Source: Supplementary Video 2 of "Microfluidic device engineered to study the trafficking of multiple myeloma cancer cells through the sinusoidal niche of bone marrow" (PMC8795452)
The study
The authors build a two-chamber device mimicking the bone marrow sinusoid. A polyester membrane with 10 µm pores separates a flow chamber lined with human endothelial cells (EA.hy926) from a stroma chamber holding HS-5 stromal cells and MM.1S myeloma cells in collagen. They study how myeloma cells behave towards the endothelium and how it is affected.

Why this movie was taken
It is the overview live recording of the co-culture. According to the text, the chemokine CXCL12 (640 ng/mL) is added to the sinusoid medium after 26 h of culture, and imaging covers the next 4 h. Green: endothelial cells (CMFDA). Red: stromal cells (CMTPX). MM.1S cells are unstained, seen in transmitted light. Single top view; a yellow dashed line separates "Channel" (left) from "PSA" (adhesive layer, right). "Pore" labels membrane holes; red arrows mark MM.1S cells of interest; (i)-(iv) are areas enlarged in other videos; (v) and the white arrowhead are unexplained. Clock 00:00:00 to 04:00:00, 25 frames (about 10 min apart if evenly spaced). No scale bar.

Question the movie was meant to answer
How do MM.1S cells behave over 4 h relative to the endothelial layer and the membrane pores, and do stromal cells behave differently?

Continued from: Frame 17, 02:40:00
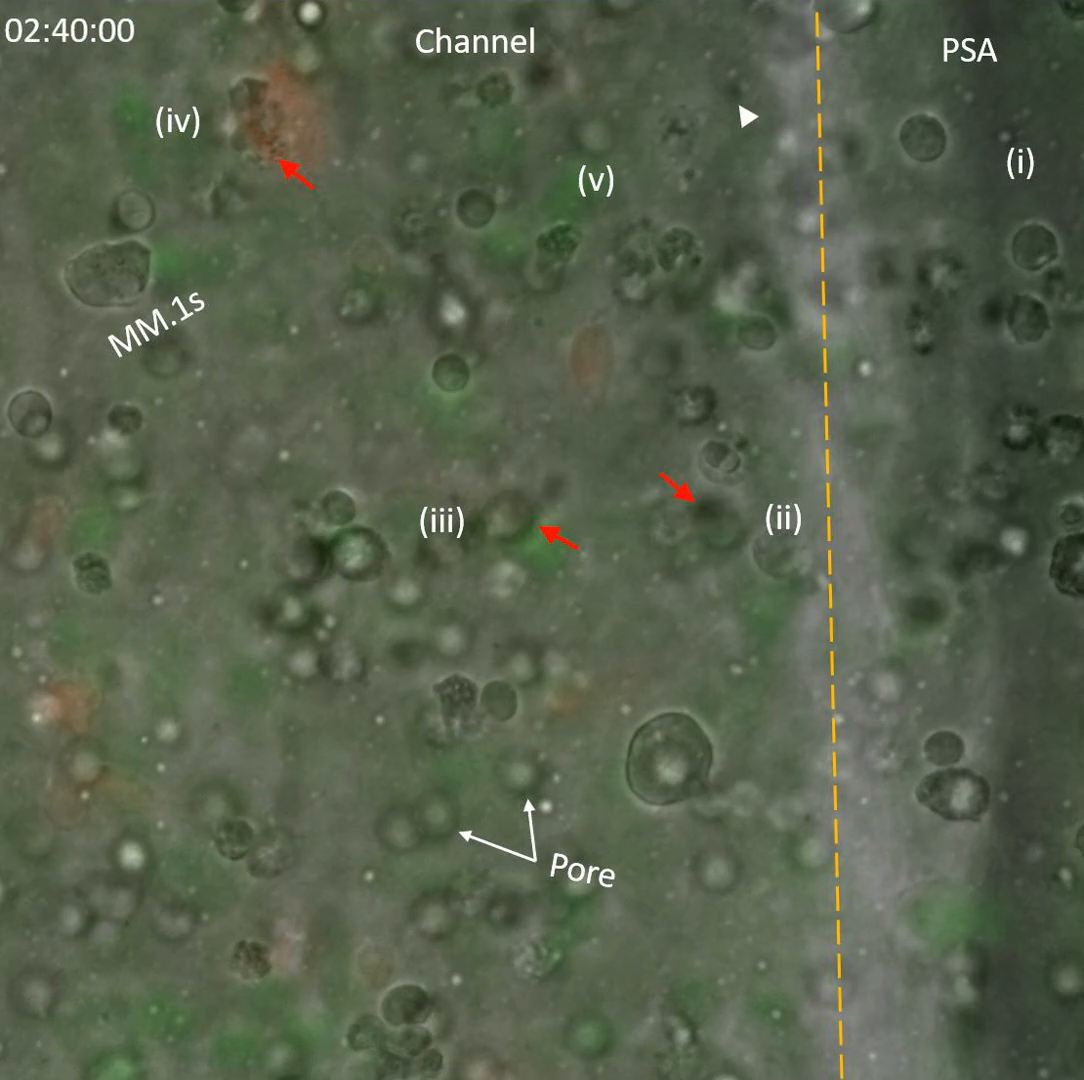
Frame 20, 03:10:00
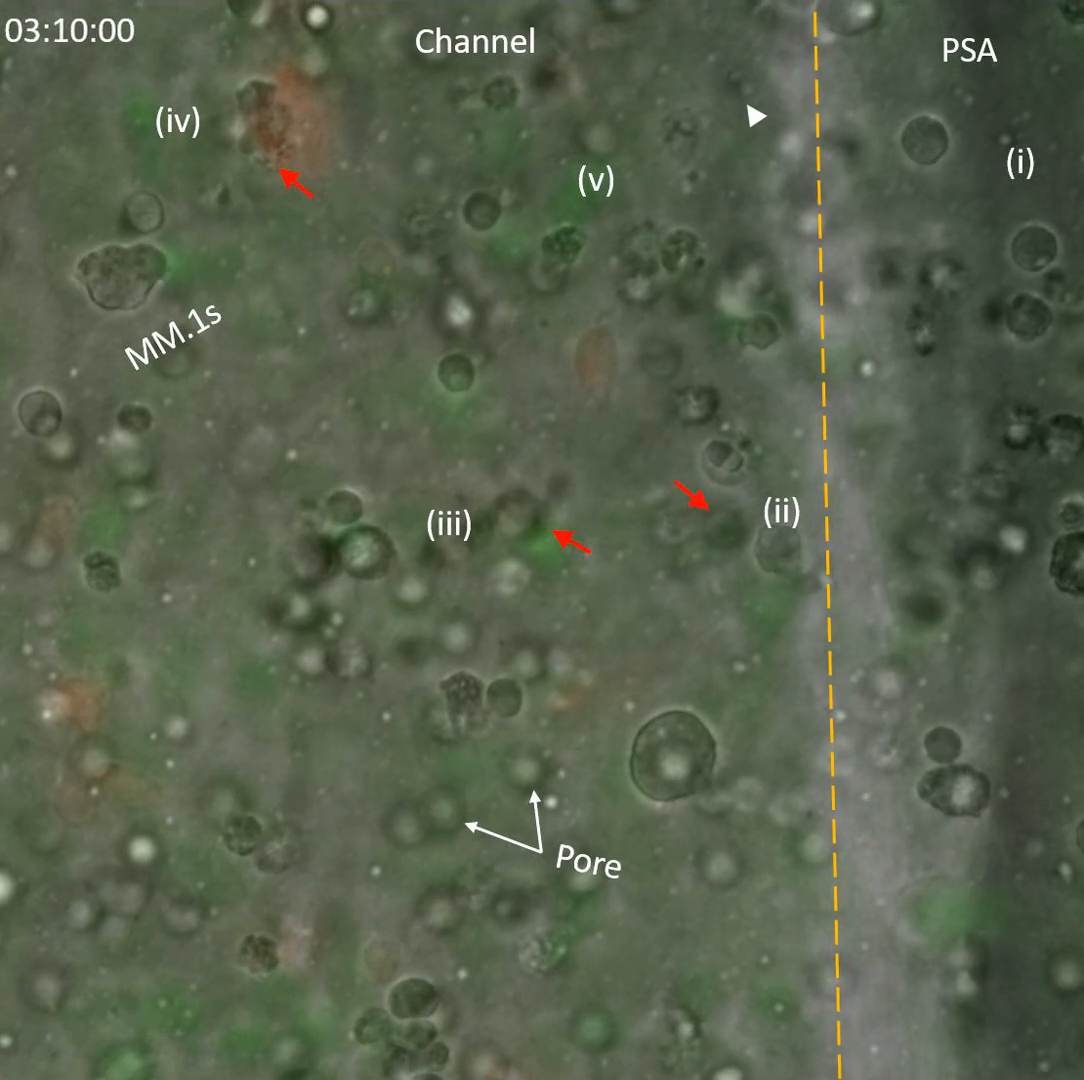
At (ii), the protruding part of the myeloma cell withdraws again. The compact body on the rim is gone by 02:50 and broader darkness lies over the pore itself; the authors' membrane-focused view likewise shows the rim clear from 02:50, while the pore stays darker than the one beside it. The cell has probably slipped back into the opening, so it has emerged and retreated within about half an hour. Such cycling suggests probing of the passage more than committed transit.

At (iii), the opposite trend develops: the body at the pore stays dark and rounded, and the membrane-focused view shows a clear crescent of cell edge bulging past the rim toward the CMFDA patch by 03:10.

The large labelled MM.1S cell is still remodelling its cortex. Its long, flat outline at 02:40 becomes shorter and deeper by 02:50 to 03:00, then by 03:10 is indented on one side, with two blunt corners, one reaching the edge of the CMFDA patch. Alternating contraction and protrusion, probably actomyosin-driven, reshape the cell without net travel. The patch lies out of focus, so contact with an endothelial cell is unproven.

CMTPX-labelled cells do not migrate, and no common heading has appeared.

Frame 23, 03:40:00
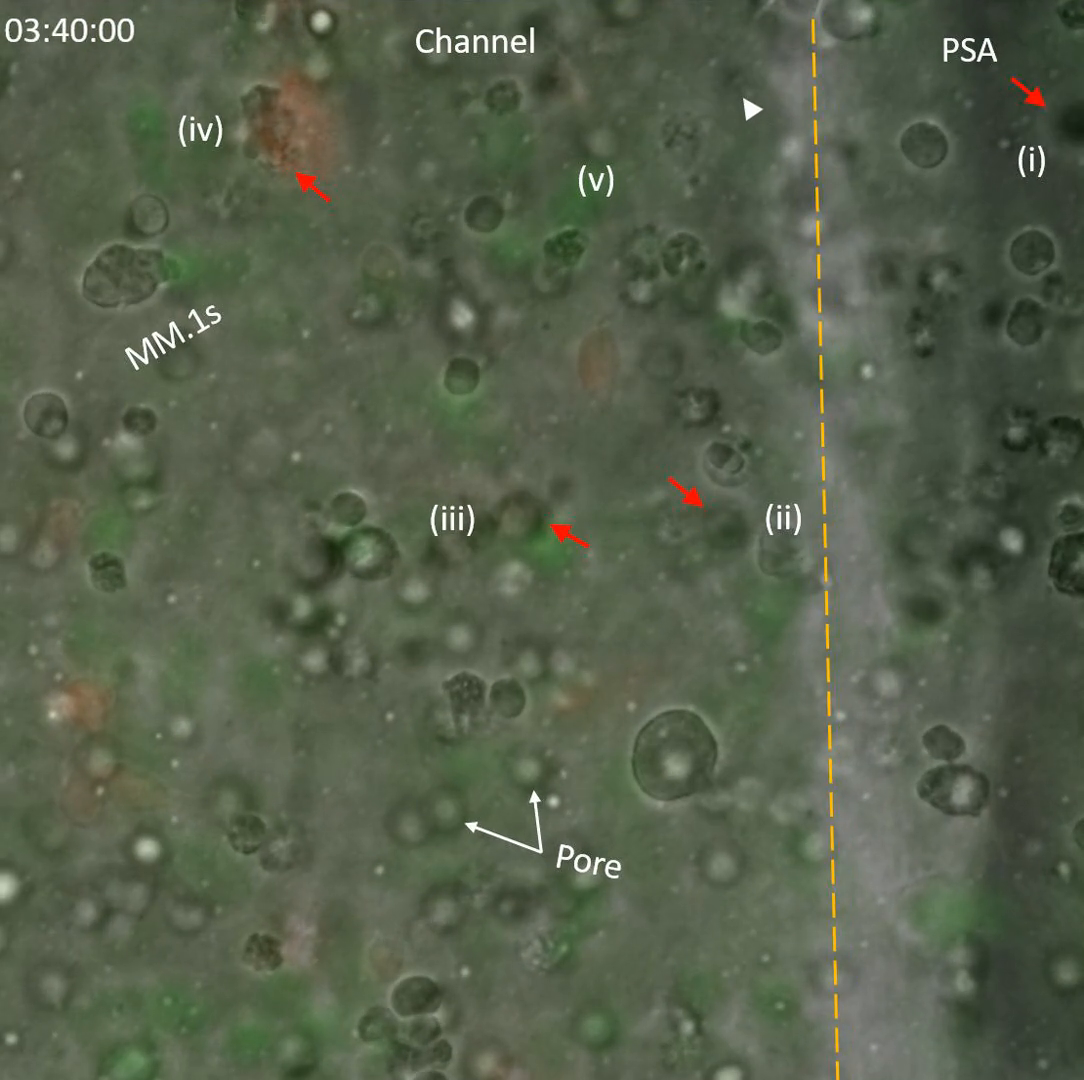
The newest active cell appears over the adhesive side at (i), where a dark, blurred body comes into view at the edge of the field by 03:30. It was absent at 03:20, and its neighbours hardly shift, so it probably crawled in from beyond the field or changed depth. It then barely moves by 03:40, giving no direction yet. The marker now picks out this body, so the round cell I followed near (i) was probably not the authors' cell of interest.

The large labelled MM.1S cell loses its indentation and becomes a rounded oval, keeping a narrow blunt protrusion toward the CMFDA patch. This favours repeated probing on that side, probably by local cortical weakening and actomyosin pressure, though contact remains unproven. Over the adhesive, the cell already blocky in the previous hour narrows further, so reshaping is not unique to the large cell.

At (ii), darkness stays over the pore and nothing protrudes, as if the cell has lodged there. At (iii), the cell edge still bulges from its pore beside the CMFDA patch. At (iv), the lost lobe has not reformed, and only granules mark its place along the stromal cell. CMTPX-labelled cells remain stationary.

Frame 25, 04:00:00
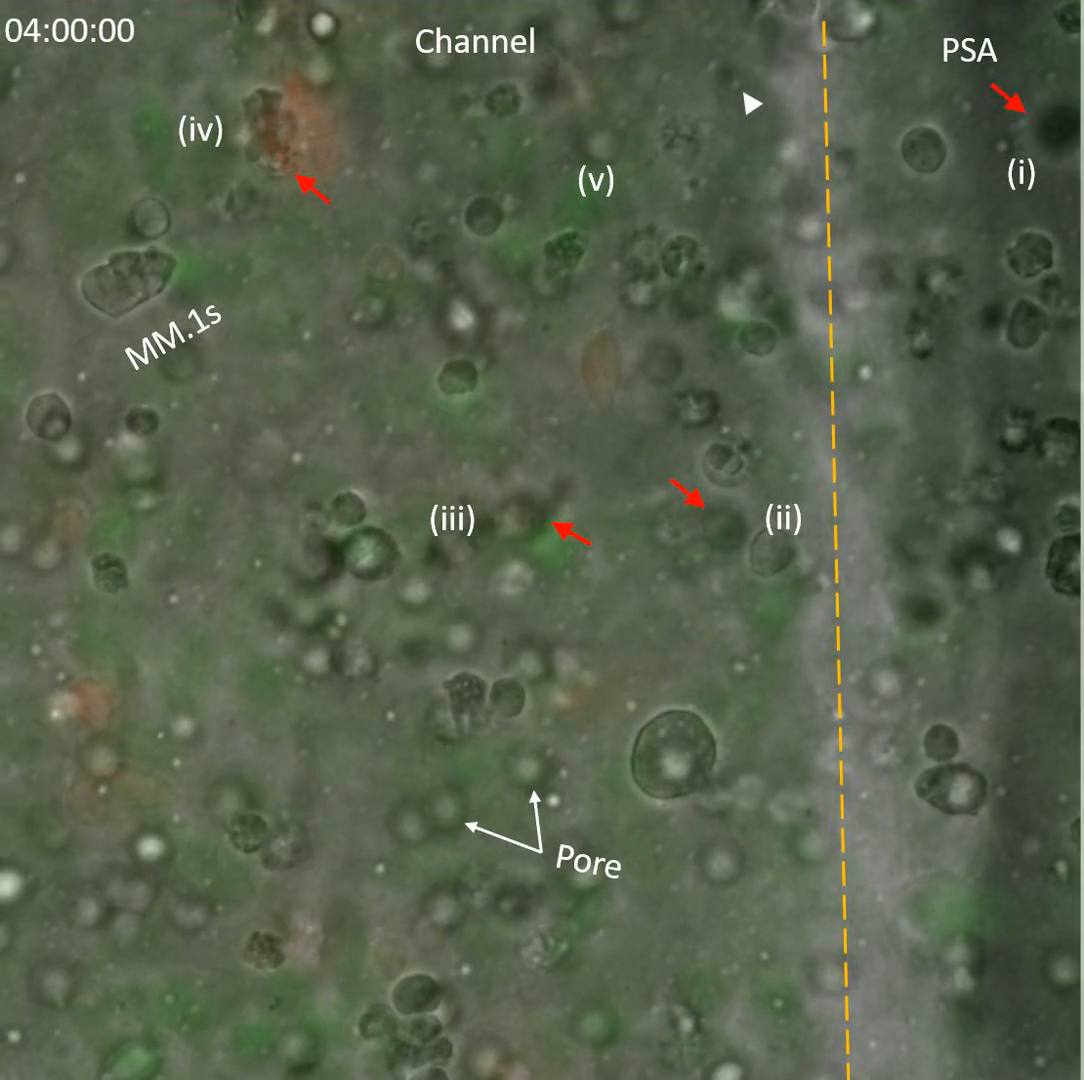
The myeloma cell at (i) now shows a direction: its dark, blurred body moves inward over the adhesive, toward the channel, by about a third of its width, roughly 4 µm in ten minutes if the 10 µm pores set the scale. Nearby round cells barely shift, which favours lateral crawling over a change in depth alone, but one step cannot establish chemotaxis to CXCL12.

The large labelled MM.1S cell broadens its narrow protrusion into a blunt, angular end beside the CMFDA patch, consistent with continued actomyosin-driven probing. Below (i), a smooth round cell becomes notched, perhaps through cortical contraction or early blebbing. Nearly all these changes fall after 03:50; the preceding ten minutes look almost unchanged.

At the pores, the cell at (ii) stays hidden and the one at (iii) still bulges beside the CMFDA patch, while at (iv) no rounded lobe has returned. Across four hours, individual myeloma cells vanished beside pores, and at (ii) and (iii) cell edges later reappeared there, while most others reshaped in place or stayed still and CMTPX-labelled stromal cells did not migrate. Pore entry is therefore well supported, but complete passage through the membrane and a shared heading are not.

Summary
The device rebuilds a marrow sinusoid wall: endothelial cells line a porous membrane, and MM.1S myeloma cells share collagen with stromal cells beyond it. CXCL12, known to drive transendothelial migration and retention of myeloma cells (PMC7802348), is supplied from the sinusoid side, although the movie does not show the gradient.

Most myeloma cells stayed within half a cell diameter of their starting sites once image drift is discounted. A few acted abruptly at pores, which the authors' membrane-focused enlargements help to identify. The cell at (ii) vanished at a pore rim between 00:00 and 00:10, partly re-emerged at 02:20–02:40 and withdrew by 02:50. The cell at (iii), lying over a CMFDA-labelled patch, vanished beside its pore between 00:40 and 00:50; a cell edge bulged from that pore from about 02:40. At (iv), a lobe against a stromal cell disappeared between 01:30 and 01:50.

The large labelled MM.1S cell was nearly round at 00:40, blunt-cornered by 02:10, indented by 03:10 and lobed by 04:00, probably through actomyosin contraction. A late body at (i) appeared by 03:30 and moved inward by 04:00. Stromal cells did not visibly migrate.

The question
The movie answers this partly. A minority of MM.1S cells enter pores, and at least one does so reversibly; the best evidence is (ii) at 00:00–00:10 and 02:20–02:50, and (iii) at 00:40–00:50. The event at (iv) is weaker, because rupture could leave similar granules. Stromal cells, by contrast, stayed in place from 00:00 to 04:00, but few are visible and their blur could hide fine protrusions.

The authors title (ii)–(iv) transmigration. Entry fits, but ten-minute sampling hides the passage, a top view does not show which chamber a cell reached, and no cell is followed out of the far side. Attraction to endothelium is not established: one cell left its CMFDA patch and the large cell only pointed toward one. Without a CXCL12-free control, causation cannot be assigned.

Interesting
Pore entry looked sudden but reversible. The cell at (ii) went in within ten minutes, then pushed part of itself back out on the same side and retreated. Squeezing the nucleus through, or competing CXCL12 from the stroma, might stall commitment. I am fairly sure of the return, but not that it is the same cell. Test with a nuclear label, one-minute confocal stacks and plerixafor.

Two very large cells behaved differently. The labelled MM.1S cell, beside a CMFDA patch, reshaped repeatedly, whereas the one below (ii), apparently overlying a pore, stayed nearly round. Endothelial cues might trigger local contractility, or either cell might be dying. The difference is clear, but its cause is speculative. Test with actin and viability reporters and blebbistatin.

Some abrupt changes are probably death. A smooth cell near (v) turned into a granular ghost between 01:00 and 01:10, and over the adhesive a cell below (i) was blocky by 02:20 and another notched at 04:00. The loss near (v) is clear; whether the (iv) lobe ended the same way, despite MM.1S cells' known strong adhesion to HS-5 (PMC7802348), is uncertain. Test with annexin V, propidium iodide and a myeloma-specific dye.

